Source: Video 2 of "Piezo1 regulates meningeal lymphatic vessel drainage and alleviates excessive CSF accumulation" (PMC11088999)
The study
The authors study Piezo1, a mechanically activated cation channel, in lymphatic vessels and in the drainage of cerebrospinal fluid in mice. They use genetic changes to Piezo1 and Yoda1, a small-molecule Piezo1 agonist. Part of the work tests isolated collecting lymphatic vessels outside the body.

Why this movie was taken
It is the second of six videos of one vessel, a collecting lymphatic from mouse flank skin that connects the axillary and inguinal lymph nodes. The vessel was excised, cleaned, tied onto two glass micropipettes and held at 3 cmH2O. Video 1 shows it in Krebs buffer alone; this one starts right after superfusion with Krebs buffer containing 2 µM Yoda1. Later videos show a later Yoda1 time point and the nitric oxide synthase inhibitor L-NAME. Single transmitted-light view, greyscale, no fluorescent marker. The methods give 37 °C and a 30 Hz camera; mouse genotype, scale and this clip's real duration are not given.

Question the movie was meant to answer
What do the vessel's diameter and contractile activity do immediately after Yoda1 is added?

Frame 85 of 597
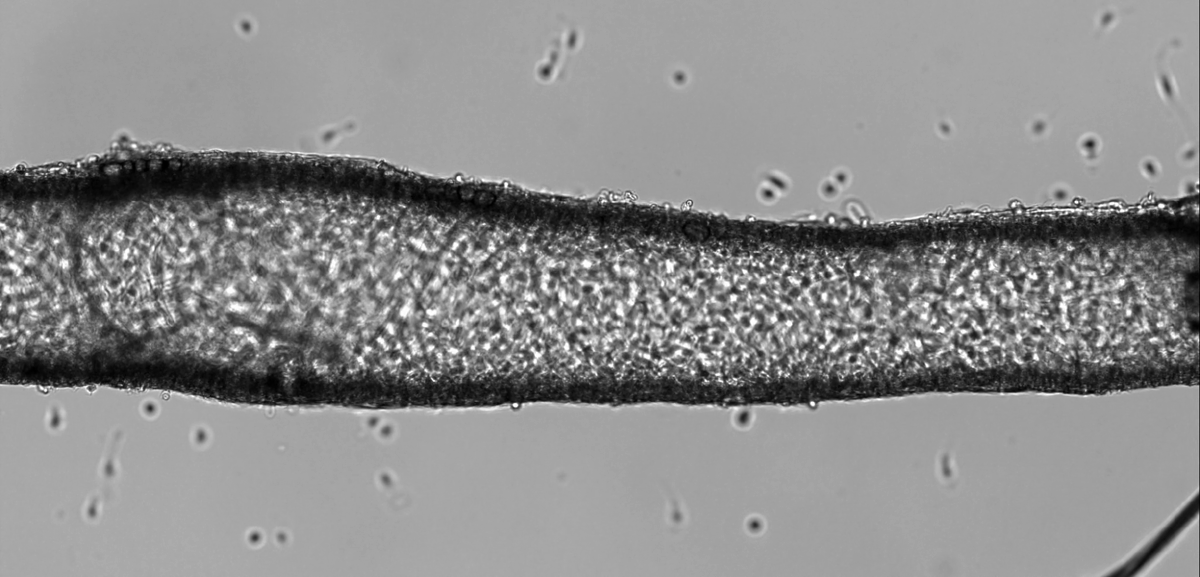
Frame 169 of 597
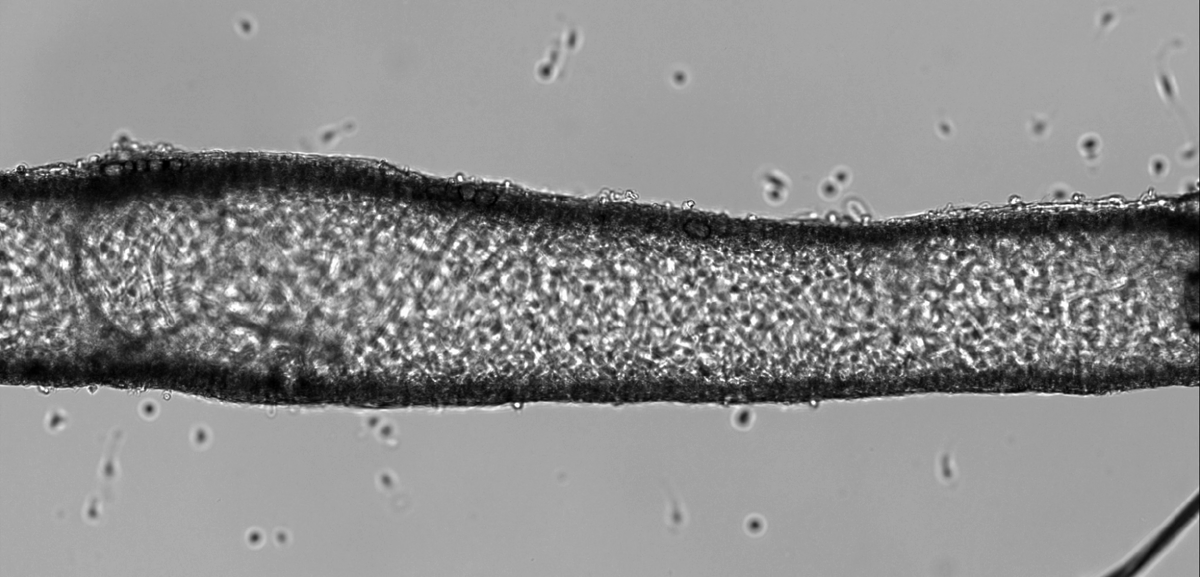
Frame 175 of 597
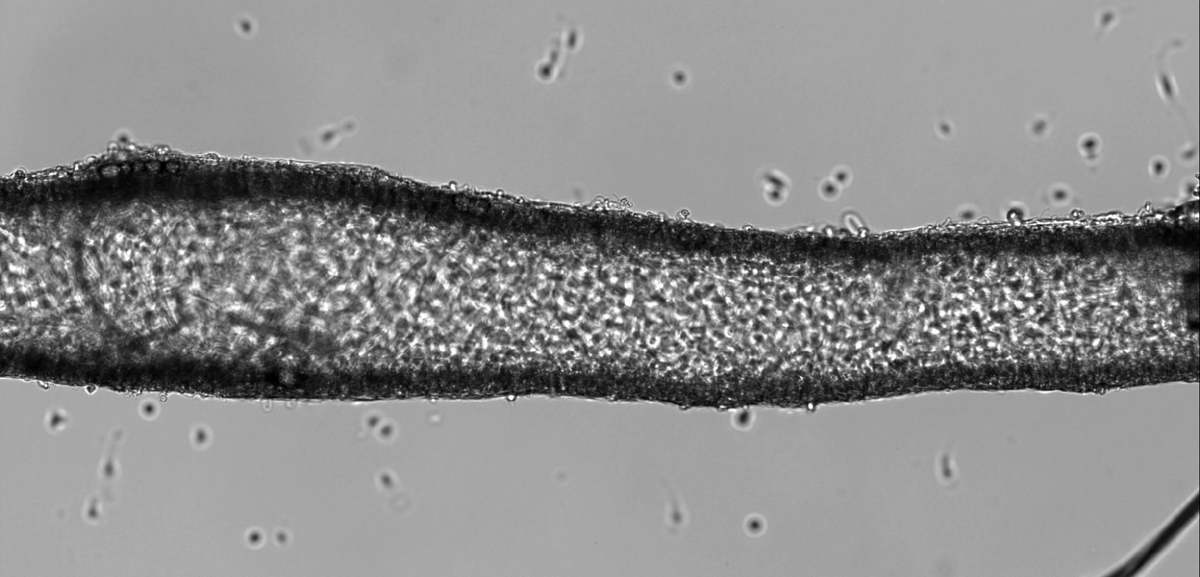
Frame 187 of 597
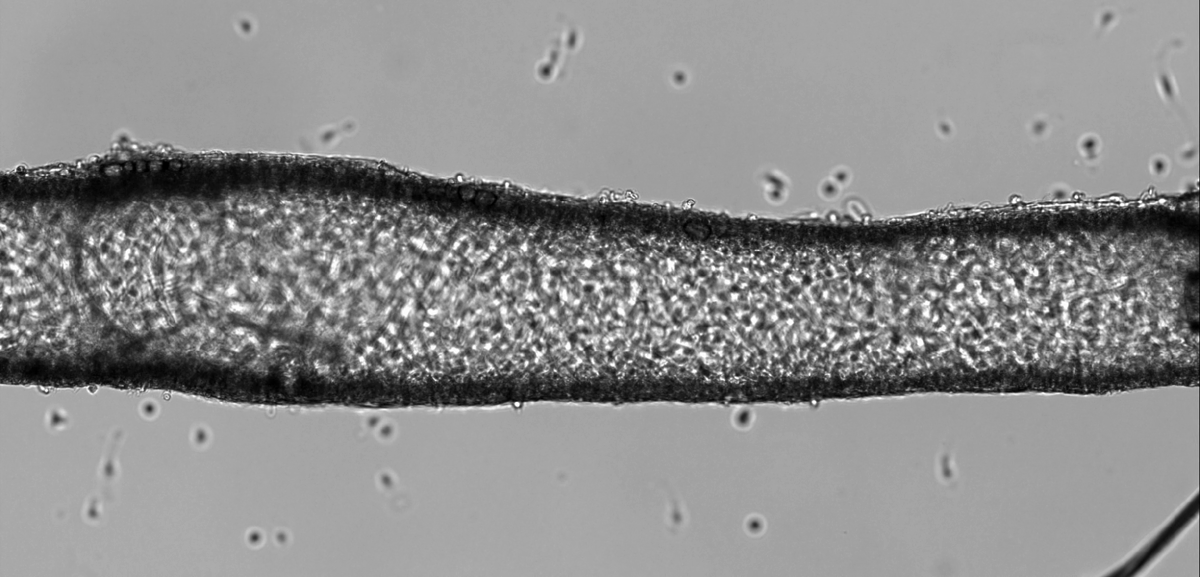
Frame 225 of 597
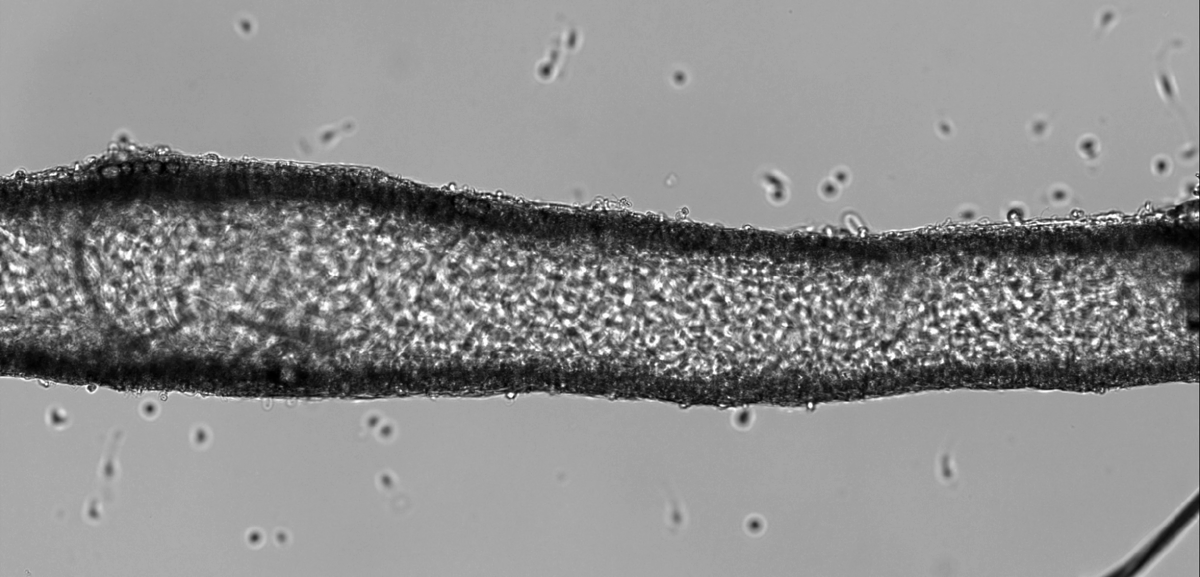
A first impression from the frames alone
Long silences last roughly whole multiples of the run cycle, as if a hidden clock of about 27 frames keeps ticking and some beats are dropped. Beats begin near frames 18, 38, 60, 85, 170, 219, 358, 462, 490, 519, 544 and 571. The short intervals late in the clip are 25 to 29 frames. The long ones (about 85, 49, 139 and 104) are close to 3, 2, 5 and 4 of these cycles, each within about 0.2 cycle for a period near 27. Inference: the pacemaker may keep oscillating in Yoda1 while some oscillations stay below threshold, or beats may start outside the view and fail to reach this segment. Either would differ from a general slowing of diastolic depolarisation. With four long intervals, onsets accurate to a frame or two and a period chosen afterwards, chance agreement is quite possible.

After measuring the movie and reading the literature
No hidden clock seen behind vessel's long pauses
In one mouse lymph vessel given Yoda1, beats come in runs separated by long pauses, but pause lengths in the two clips (4 and 8 pauses) fit whole multiples of a steady beat period no better than chance.

What cannot be tested comes first. This is one vessel, without voltage or calcium, and only part of its length is in view, so no pacemaker mechanism can be shown.

Lymphatic vessels pump by spontaneous beats set by a pacemaker in their muscle. The first reader saw runs of beats about 27 frames apart, just after Yoda1, separated by silences that seemed to last whole multiples of that cycle, as if a hidden clock kept ticking.

All 12 listed beats are there, with intervals of 85, 49, 139 and 104 frames among runs of 20-29. Silences occur in 2 of 2 Yoda1-alone clips and in none of the other four, where the vessel beats about every 12-13 frames.

The multiples do not stand up. A period of 27.1 frames fits the 4 silences with an rms error of 0.15 cycle, but random silences with a freely chosen period do as well 40% of the time. The mean of all short intervals, 25.0, fits at chance, and the run cycle drifts from under 20 to nearly 29 frames. Two post hoc tests near 27 frames do favour the reader (p = 0.034 and 0.046, uncorrected).

The independent test went against it. In the steady-state clip 8 long intervals fall at 1.67-2.72 cycles of 27 frames without clustering at whole numbers, and no period from 20 to 31 beats chance (p = 0.91). A clock with 1-2 frame jitter would have been found 94-100% of the time; a loose one only 39-50%. A freely drifting clock fits 6 of 8, but so do 77% of random intervals, so it cannot be tested here.

The wall shows no beat-shaped dip in the 4 silences of this clip, where a test beat of about 1% was recovered. The steady-state clip is noisier, and its shortest silences are poorly sensitive. Edge strips show no blocked wave in the windows tested.

One side result: the leading end switches. Six of 12 beats after long intervals start on the left, against 0 of 11 after short ones (p = 0.014, noticed afterwards). The other six long pauses end in right-led beats. Two sites, usually at the ends with one dominant, are already described.

The paper reports the fall in mean frequency and its eNOS dependence, not the intervals. Burst-and-pause beating is known in mouse lymphatics, and beat rate follows diastolic depolarisation in this vessel type. Best reading, inferred: ordinary slowing with irregular pauses; the clock is a chance pattern.

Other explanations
1. Steady clock with dropped or subthreshold cycles. For: Video 2 residuals of 0.12-0.18 cycle in 4 of 4 long intervals; post hoc p about 0.03-0.05. Against: 8 Video 3 intervals at chance, run cycle drifting. Tight clock across both clips about 1%; loose, drifting or Video-2-only clock about 4-5%. Purely electrical oscillation is untested.
2. Waves that start off-view and fail before this segment. For: most beats lead from the right edge, so the site may be off-view. Against: edge strips stay near noise (maxima 0.7-1.7 against beat level 7-8) in every window tested, which covers 3 of 4 long silences in Video 2 and 5 of 8 in Video 3; all 25 timed beats register at both ends. Block further out is not excluded. About 4%.
3. Two pacemaker sites. Seen: 1 of 12 timed beats in Video 2 and 5 of 13 in Video 3 lead from the left. Left lead follows 6 of 12 long intervals and 0 of 11 short ones (Fisher p = 0.014; noticed post hoc, one vessel). Against its setting interval length: the other 6 long intervals (85, 49, 139; 46, 73, 45) end in right-led beats. End-to-end lags are mostly under one frame. Site switching probably real (75%); compatible with the best explanation.
4. Imaging artefact: beats are smooth multi-frame events without frozen frames; under 3%.

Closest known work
Nearest: PMC11384908 (opened): mouse popliteal lymphatics can show "burst contractions", 3-8 beats then a short pause, and metabolic inhibitors slow them via KATP. Same run-and-pause rhythm; different vessel and drug; no integer-multiple test in passages read. Left as new: only that one vessel shows such a rhythm under Yoda1, a minor detail of a reported slowing.
PMC11088999 (source, opened): same vessel; mean frequency fall and L-NAME reversal; no interval analysis.
PMC12425481 (opened): same vessel type; frequency tracks diastolic depolarisation rate. No Yoda1 in passages read.
PMC7600536 (opened): at most two pacemaker sites, usually at the ends, one dominant, switching probability defined. Matches the switching; different drug context.
PMC10194823 (opened): "somewhat irregular" frequency with KATP gain of function.
PMC11706657 (opened): two-clock pacemaker model; passages read describe frequency, not dropped beats.
PMC12148206 (opened): wave conduction and NO; no multiples in passages read.
PMC3634525 and PMC9793343 could not be opened. A search for interval multiples returned no lymphatic paper.

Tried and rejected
Period scan 20-31 frames, fixed period, uniform and jitter nulls, phase grid. Half-cycle grid 10-16 frames: Video 2 p = 0.88, Video 3 best 14.9 with p = 0.065, dropped as another post hoc fit. Drifting period 21.4-28.8: fits at chance rate. Ripple fits and matched filter with injected beats. Edge-strip motion. Frame-difference onsets failed on Krebs and L-NAME clips (high baseline), so diameter troughs were used there. Lag-1 interval correlations 0.36 and 0.57 not tested: too few intervals.

